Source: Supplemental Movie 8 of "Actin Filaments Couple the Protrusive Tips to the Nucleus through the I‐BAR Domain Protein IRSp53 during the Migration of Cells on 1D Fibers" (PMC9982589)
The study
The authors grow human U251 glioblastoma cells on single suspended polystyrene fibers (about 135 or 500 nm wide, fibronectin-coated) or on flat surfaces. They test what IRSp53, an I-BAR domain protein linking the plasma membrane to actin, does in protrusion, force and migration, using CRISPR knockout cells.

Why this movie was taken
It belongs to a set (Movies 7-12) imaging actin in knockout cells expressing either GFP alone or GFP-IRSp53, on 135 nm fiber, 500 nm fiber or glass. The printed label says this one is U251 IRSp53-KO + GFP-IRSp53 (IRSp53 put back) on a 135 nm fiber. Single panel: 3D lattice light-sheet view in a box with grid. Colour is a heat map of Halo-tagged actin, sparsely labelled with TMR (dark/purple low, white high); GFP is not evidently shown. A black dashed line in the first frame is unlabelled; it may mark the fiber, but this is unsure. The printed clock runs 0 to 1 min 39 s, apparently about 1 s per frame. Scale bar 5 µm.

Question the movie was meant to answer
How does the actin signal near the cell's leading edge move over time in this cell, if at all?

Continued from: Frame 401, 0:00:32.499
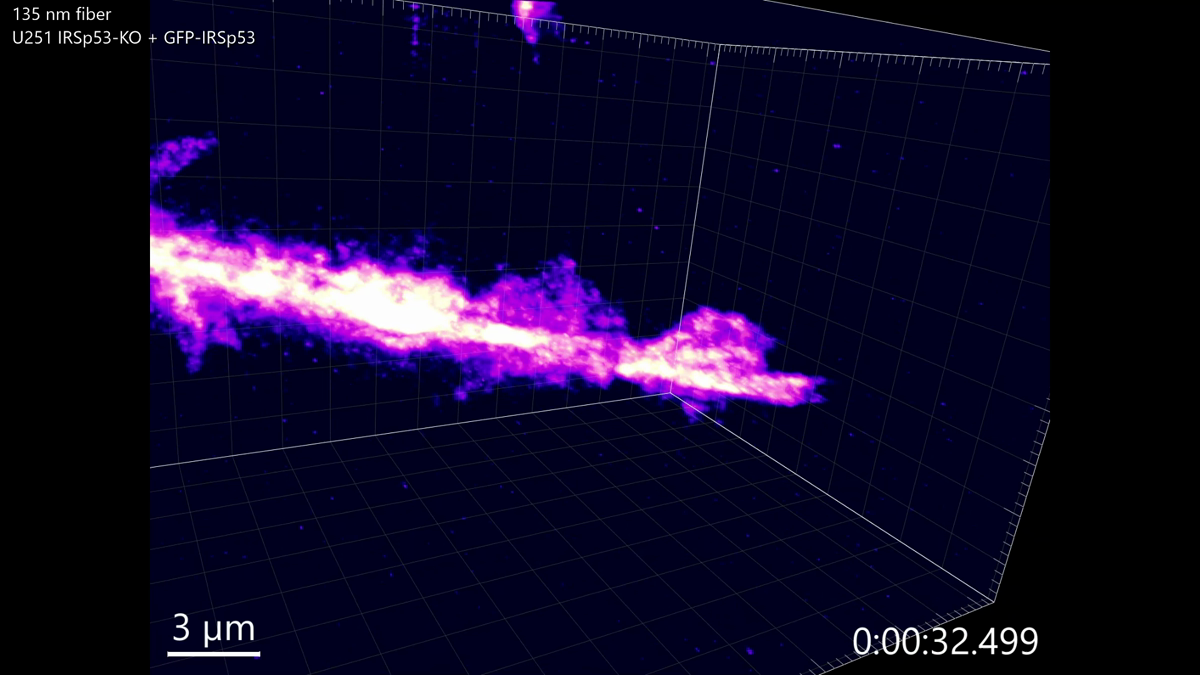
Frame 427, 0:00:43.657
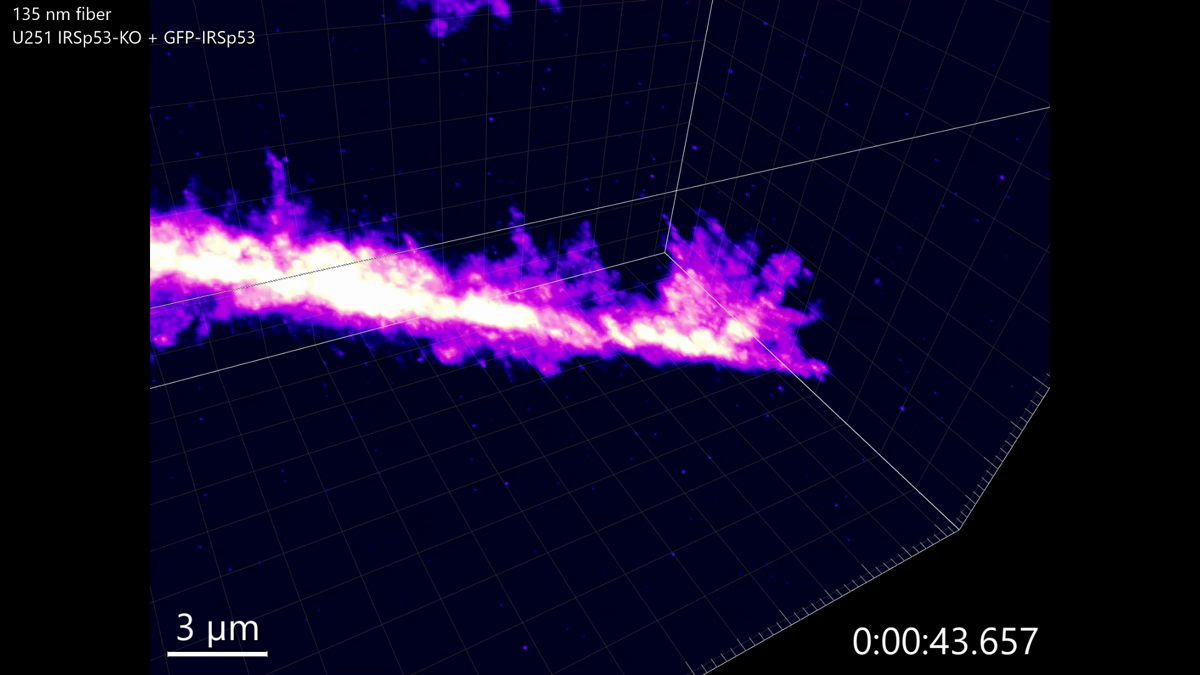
The restored cell is opening its compact forward lobe into a ragged fan. The clock runs forward again, so this repeats 32 to 44 s from a new, turning angle. The lobe stays rounded until about 37 s. By 39 s its actin is spreading into a fringed sheet, and by 44 s the fringe has become separate fingers on a margin 1 to 2 µm taller, partly from the turn. The foremost tip keeps about the same distance from the neck, so the gain I reported after 40 s does not appear by 44 s here. The cell probably spreads branched actin sideways, then gathers some into bundles.

Behind the neck, one spike peaks near 39 s and loses its faint end while a neighbour sharpens from the same sparsely filled base, consistent with rapid local turnover. Another spike appears above the swelling by 39 s and later bends, though rotation may have exposed it. Swelling and neck keep their spacing; coherent rearward flow remains unresolved.

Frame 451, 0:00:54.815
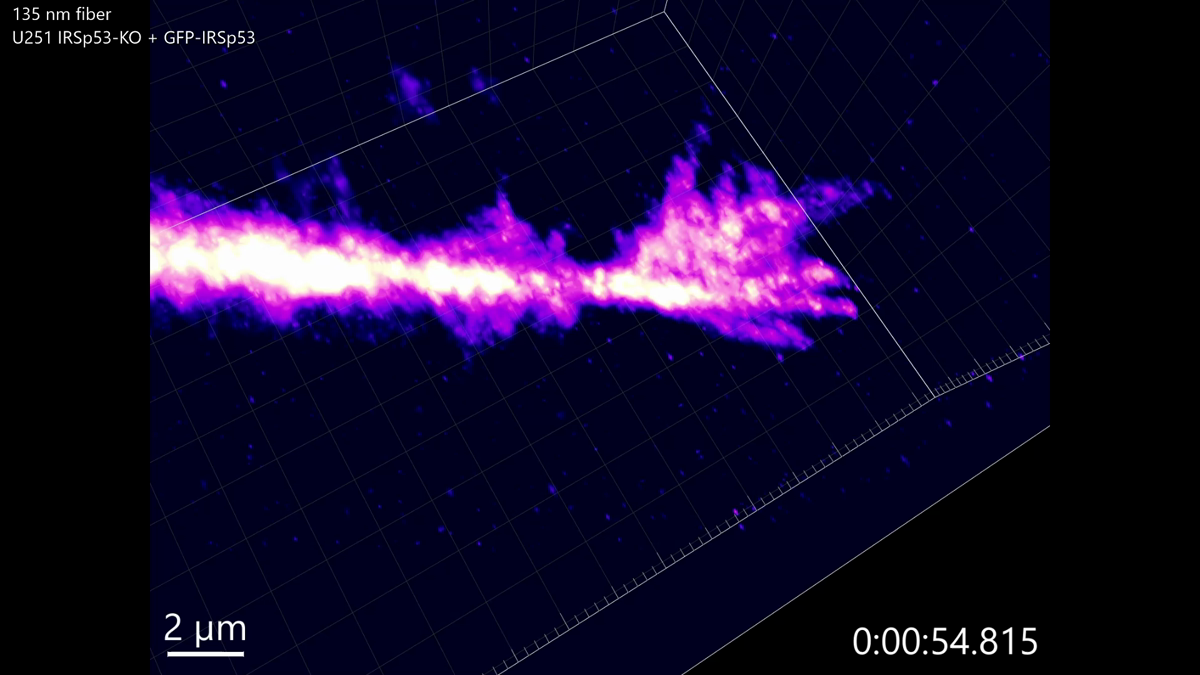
The restored cell is spreading its front into a broad fan while a long side spike shortens. The spike stands at the fan's rear edge, just ahead of the neck, and appears to grow by about 2 µm by 50 s. It is probably the side spike already some 4 to 5 µm long in the steadier view, swinging into side view as the box turns, so this growth is mostly perspective. By 55 s its faint end has broken up and shortened by about 1.5 µm. That loss is probably real, because the steadier view shows the side spike shrinking over the same seconds.

The dense rear edge of the fan meanwhile gives way to a wider, speckled sheet, consistent with a ruffle unfolding, perhaps with branched assembly. Its front margin divides into several forward fingers, and a sparsely filled upper branch reaches farther forward, yet the main tip stays about 7 µm from the neck.

Behind the neck, two spikes become a single-peaked fin, suggesting local turnover. The speckles inside the fan follow no consistent rearward path in this turning view, so flow within it remains unresolved here.

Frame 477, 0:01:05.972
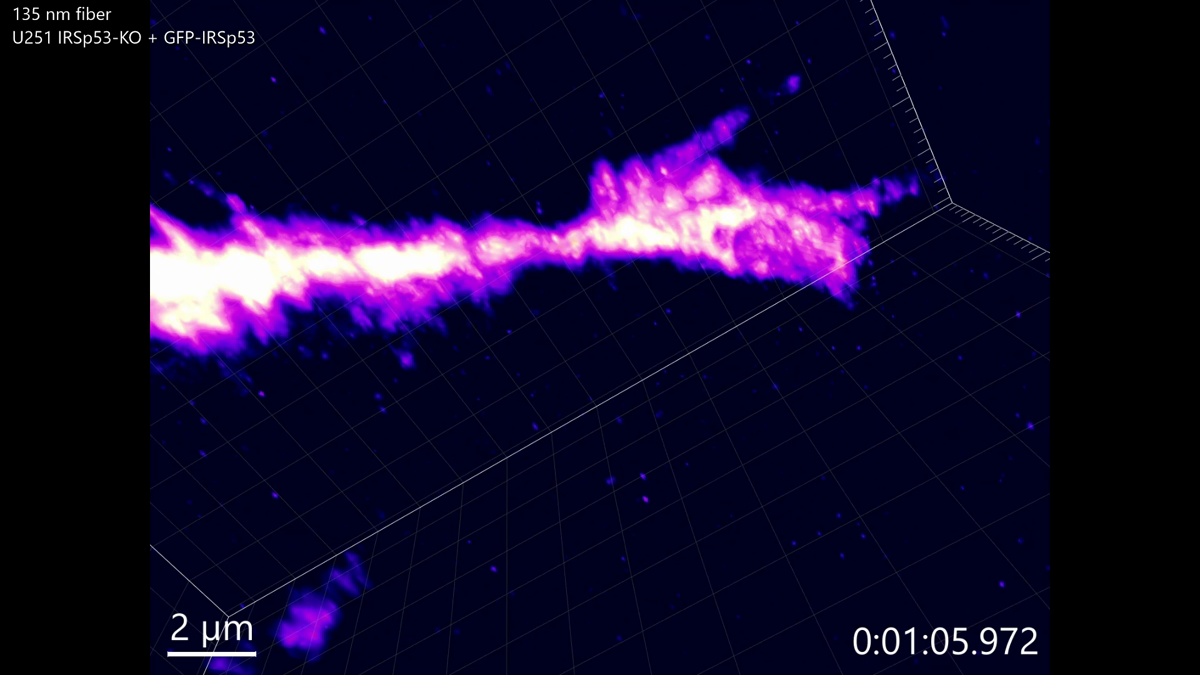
The restored cell replaces a pointed lobe at its front with a broad, hollow-looking sheet. Actin fingers along the fan's lower edge gather into one taper that reaches roughly 1 µm farther by 57 s. By 59 s the taper blunts, and by 62 s it is a rounded sheet with a brighter rim around a sparsely filled centre. Probably branched actin is spreading the membrane, though a fin turning face-on would look similar.

A dense ridge strengthens inside the fan from about 59 s and by 66 s continues from the axial core around the base of this sheet. It may be a fold where sheets meet or newly concentrated actin; it does not travel toward the neck. On the opposite edge, one finger leans forward by 66 s, matching the replay.

The farthest actin stays about 8 µm from the neck here. The steadier view showed the broad front advancing by about 1 µm over these seconds, so foreshortening probably hides the gain. Behind the neck, actin features at the trunk's front move rearward relative to the fan's base, as in the replay; no rearward stream is evident within the fan itself.

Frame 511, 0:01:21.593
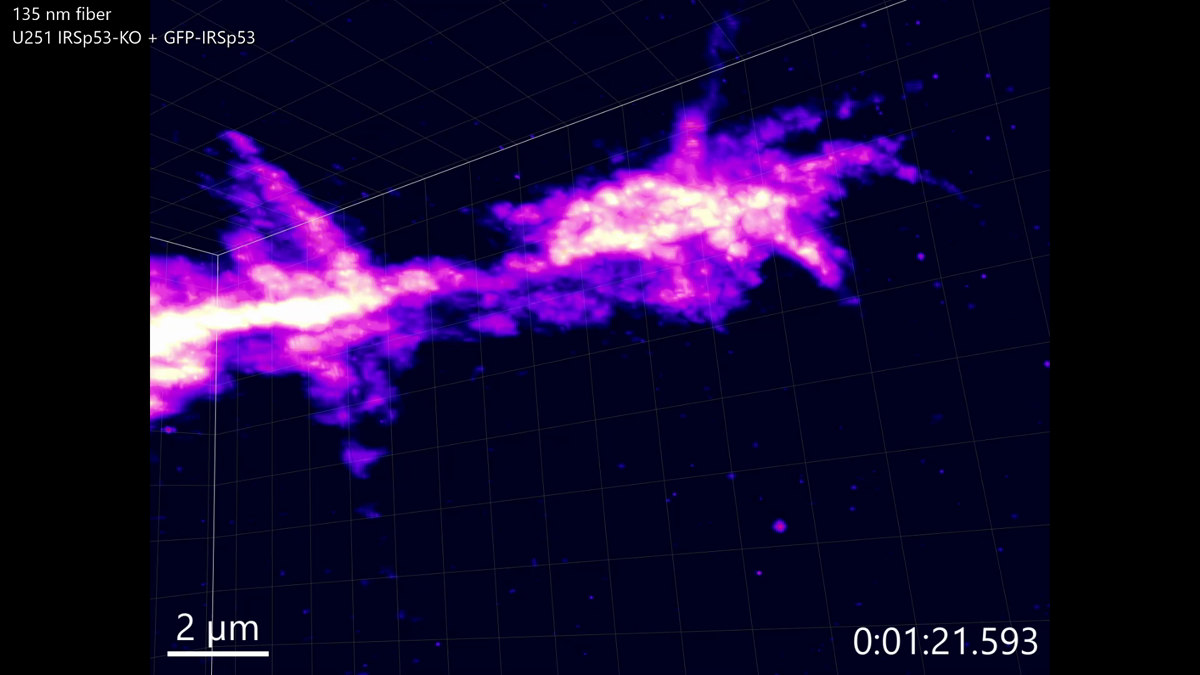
The restored cell folds or narrows its rounded front sheet into a taper by 68 to 70 s, then divides it into diverging forward fingers by 75 s. By 82 s, actin forms a broad, mottled fan with spikes in several directions. The cell is probably alternating between branched sheets and bundled spikes, though the turning view exaggerates the change. The tip stays roughly 8 to 9 µm from the neck in this view. The steadier view showed it farthest forward near 75 s and about 1.5 µm shorter soon after, so perspective is probably masking real extension and retraction.

Along the swelling, one flank spike reaches roughly 2 µm by 70 s, persists to 77 s, then breaks into a separate spot by 82 s: a detached fragment, or a tip on a poorly labelled shaft. Opposite it, two ribs around a dim gap become a taller, partly filled fin, through growth, unfolding or exposure by rotation.

The neck dims by 77 to 82 s, repeating the earlier loss from another angle. As it thins, actin features at the trunk's front drift rearward by roughly half a micrometre relative to the fan's base. The neck is therefore probably being drawn out as well as losing actin, though no single feature can be followed through it.

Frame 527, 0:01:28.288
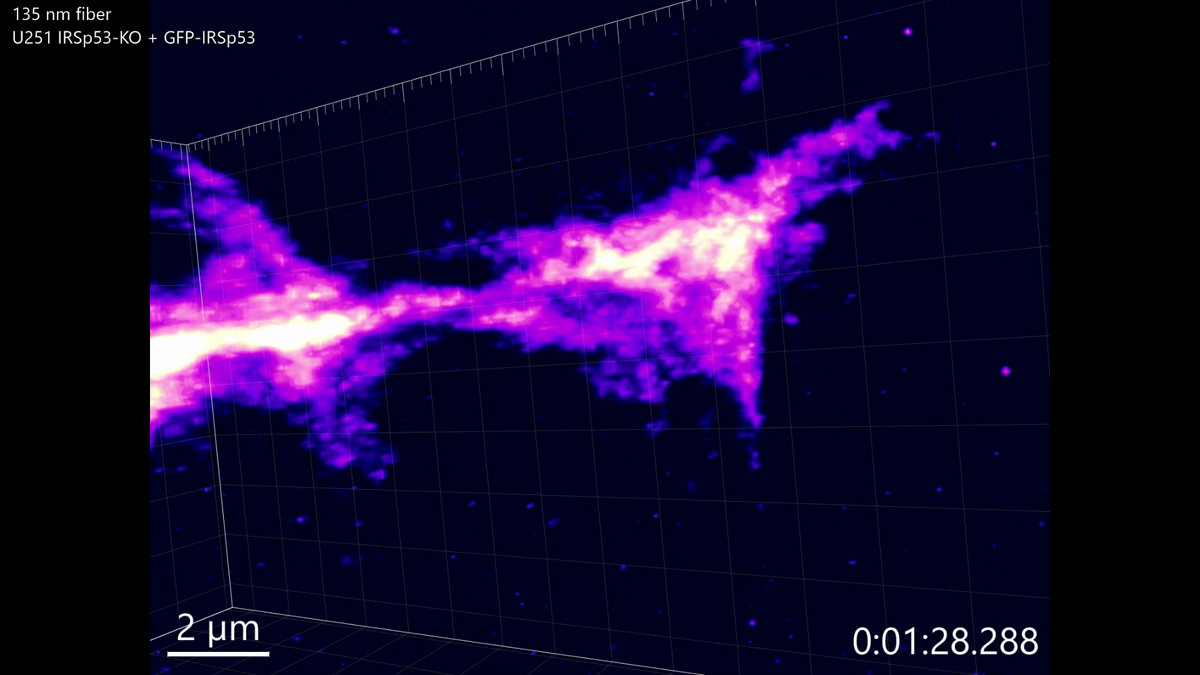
The restored cell turns a separate finger at the front of its fan into the stiff edge of a sheet. By 86 s that finger stands almost crosswise to the protrusion, and by 88 s sparser actin fills the web behind it. Its reach grows by about 2 µm in under 5 s, too fast for polymerisation alone, so rotation and unfolding probably account for most of this. It may be the ruffle seen rising earlier. On the opposite side, a spike fades at its base, leaving an isolated actin fragment.

The fan's densest actin regroups toward the finger's root rather than the neck. A bright spot at the fan's rear edge sharpens into a streak by 86 s, seems to shift slightly neckward, then dims: a local fold or brief actin accumulation, too brief to establish flow.

Below the swelling, the spot I called possibly detached rejoins its spike by 84 s, favouring a poorly labelled shaft. The tip still lies about 8 µm from the neck. The slow rearward drift seen in the steadier view cannot be tested over these few seconds, because the turning view reshapes the fan too quickly.

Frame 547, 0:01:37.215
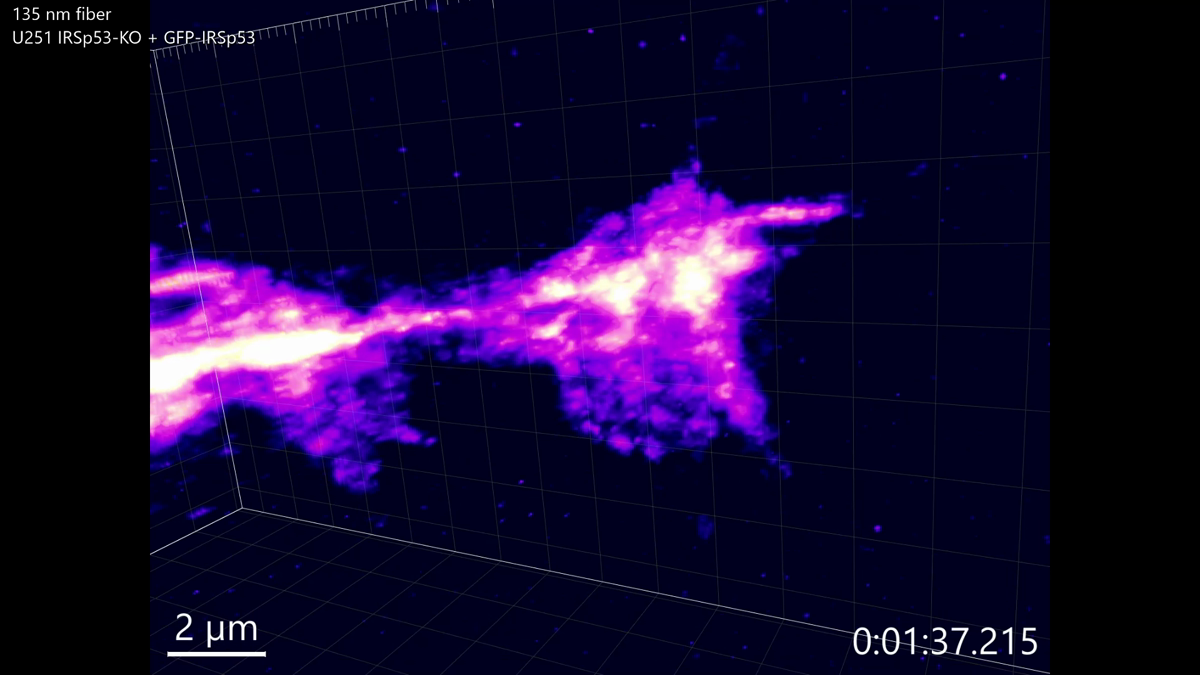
The restored cell keeps filling in its front fan while its ragged forward lobe becomes a single straight spike. Behind the crosswise finger, the web's free margin spreads roughly 1 µm outward between 88 and 97 s. By the end it is a rounded sheet with actin spots along its rim and dim patches inside. The steadier view showed a ruffle with similar dim patches spreading about as far, so this is probably real: local branched assembly plus some unfolding of membrane. The finger becomes wider and less dense after 93 s, as if its bundle were loosening into the sheet.

A ruffle-like peak rises on the opposite side by 95 s, though the turn may expose much of it. The forward spike thins and swings, and in the steadier view it shortens by about 1.5 µm over these seconds, so the cell is withdrawing its tip. Below the swelling, a spike broadens into a sparse fin, so general spike loss there now looks doubtful.

The fan's forward dense patch shifts about half a micrometre neckward, and the front edge shifts with it. The same happens in the steadier view, so the rearward motion is probably real. Because actin and edge move together, it could be flow that outpaces assembly or retraction of the whole front.

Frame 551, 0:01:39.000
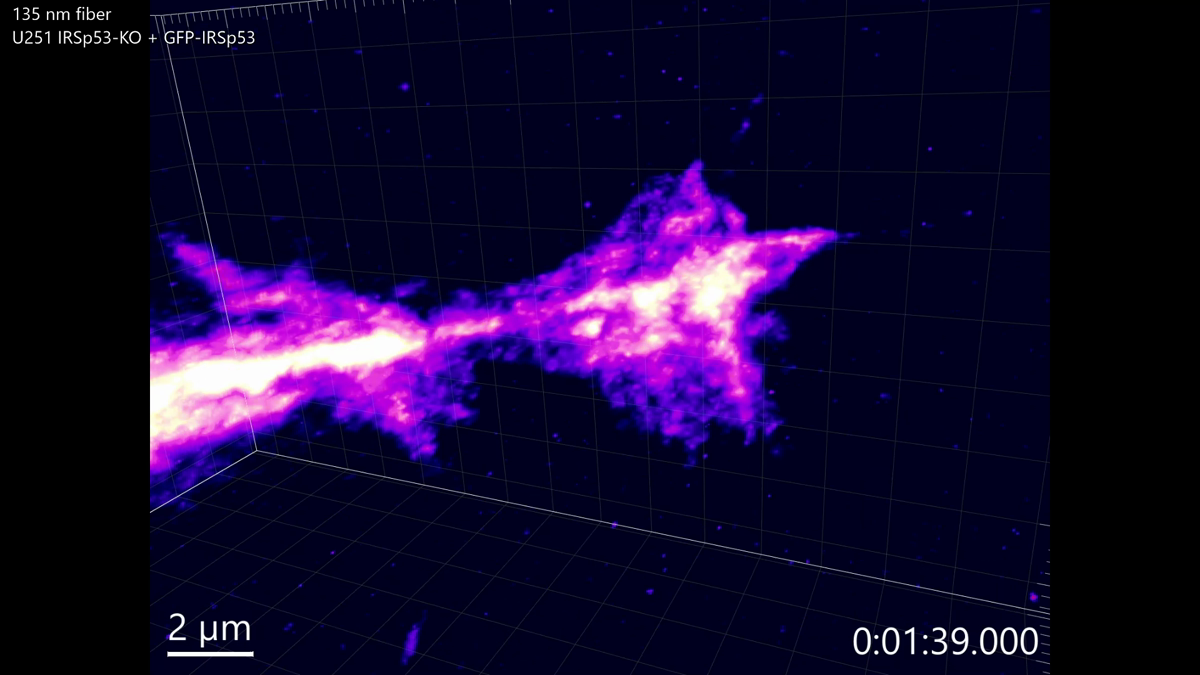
The restored cell ends the record with its fan-shaped front still extended. Less than two seconds pass while the view turns, so most of the shape change is probably perspective rather than growth. The forward spike now rises from a broad, triangular base of sparser actin. The single straight spike I described was therefore probably, in part, a small sheet with a stiff edge seen side-on. Opposite the crosswise finger, the ruffle stands slightly taller around dim patches, while the web's rounded margin looks ragged. Below the swelling, the sparse fin narrows to a denser point. Brief actin turnover or folding could contribute to each.

Allowing for magnification, the fan's densest actin remains about 7 µm from the front of the swelling, and the spike tip about 10 µm. Over these 99 s, the movie supports fast local remodelling around a stable axial core without clear net advance, because the tip's extension to 75 s was lost again. Slow rearward drift, at tens of nanometres per second, was visible at the fan's front and at the front of the trunk when the view was steady, but these last seconds are too short to add to it.

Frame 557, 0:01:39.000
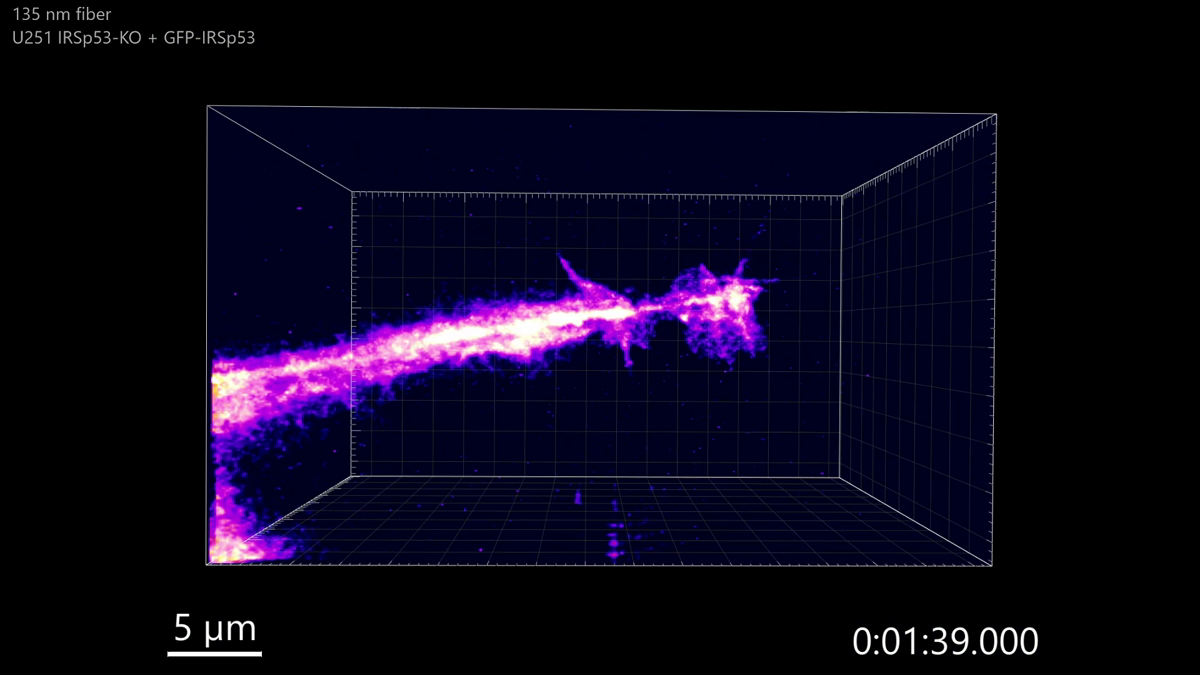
The restored cell does nothing new here: the clock stays at 99 s and only the viewpoint changes, so every difference in shape is perspective.

The wider view instead shows how the remodelling front fits into the cell. A thick actin trunk enters from one face of the imaged volume, where more actin extends down to a second patch, probably the cell body's edge cut off by that face. The trunk tapers toward the front and carries a dense axial core. The swelling I described is therefore better read as the forward part of this trunk than as a discrete body. Beyond a short neck, actin opens into a lacy fan about 5 µm across, probably a thin branched network with spikes on its rim.

The rear flank fin appears here as a slender, backward-slanting spike on a broader base, so its sheet-like look depended partly on angle.

The view matches the first one, which allows a direct comparison. The tip has not advanced, the neck carries about half its earlier actin signal, and the fan carries more. The peak of the trunk's actin has moved rearward by less than 1 µm, so rearward drift at the front has not carried the whole trunk back.

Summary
The restored glioblastoma cell holds a long actin trunk, probably on the fiber, and remodels its front around a persistent axial core. In other cells, branched actin spreads such sheets and bundled filaments stiffen spikes. IRSp53 can link curved membrane to both, though its position is not shown here.

At 0 s the front is slender and splayed. By 18 to 25 s the turning view shows a fork with a ribbed side branch, which narrows to a spike by 37 s. Between 32 and 50 s a compact lobe opens into a ragged, fingered fan. The tip extends about 3 µm from 46 to 75 s, then loses it by 97 s. A side fin spreads to 81 s and withdraws as a ruffle rises opposite it. Replays showed that some larger changes were rotation.

The first and last frames share nearly the same view. The tip has not advanced, a narrow neck has formed, and a lacy fan has replaced the slender front.

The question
Yes, in part. Near the leading edge actin is highly mobile, and a slow net rearward motion is measurable when the view barely turns. From about 70 to 97 s the fan's front edge, with actin behind it, moves rearward at roughly 60 nm/s. Fine actin at the trunk's front, behind the neck, drifts rearward at about 25 to 35 nm/s between about 50 and 97 s. The fan's base and the main swelling move little. The replay, turning differently, gives the same directions. These speeds lie within those reported for fibroblast retrograde flow (PMC2535565).

This is not one stream from tip to trunk. While the tip extends, before about 70 s, the outer fan shows no consistent rearward drift. Edge and actin later retreat together, so flow outpacing assembly, retraction and folding cannot be separated. The matched 0 and 99 s views place the trunk's peak actin less than 1 µm farther back, so bulk transport is small. A single cell cannot show what IRSp53 contributes.

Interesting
1. The neck loses most of its actin by 78 s, then partly refills. The trunk's front drifts back while the fan's base stays put, so the neck may be stretched by a rearward pull from the trunk against a fan anchored to the fiber. Thinning is fairly certain, its cause a guess. Cutting the neck with a laser, or inhibiting myosin, would test it.

2. Sheets and spikes interconvert, and fins rise on opposite sides in turn. Ruffles coil around suspended fibers in myoblasts (PMC10497540), so the front may be partly wrapping round its fiber. Confidence is low, because the view also turns. Angular tracking about the fiber axis in the raw volumes, in IRSp53-restored and knockout cells, would test it.

3. Isolated actin spots appear beyond flank spikes (24.9 s, 82 s), and one later rejoins its spike. Shafts may be sparsely labelled, or actin may turn over faster there than at tips. I favour labelling, with low confidence. A membrane marker with dense actin labelling would show whether the shaft is continuous.

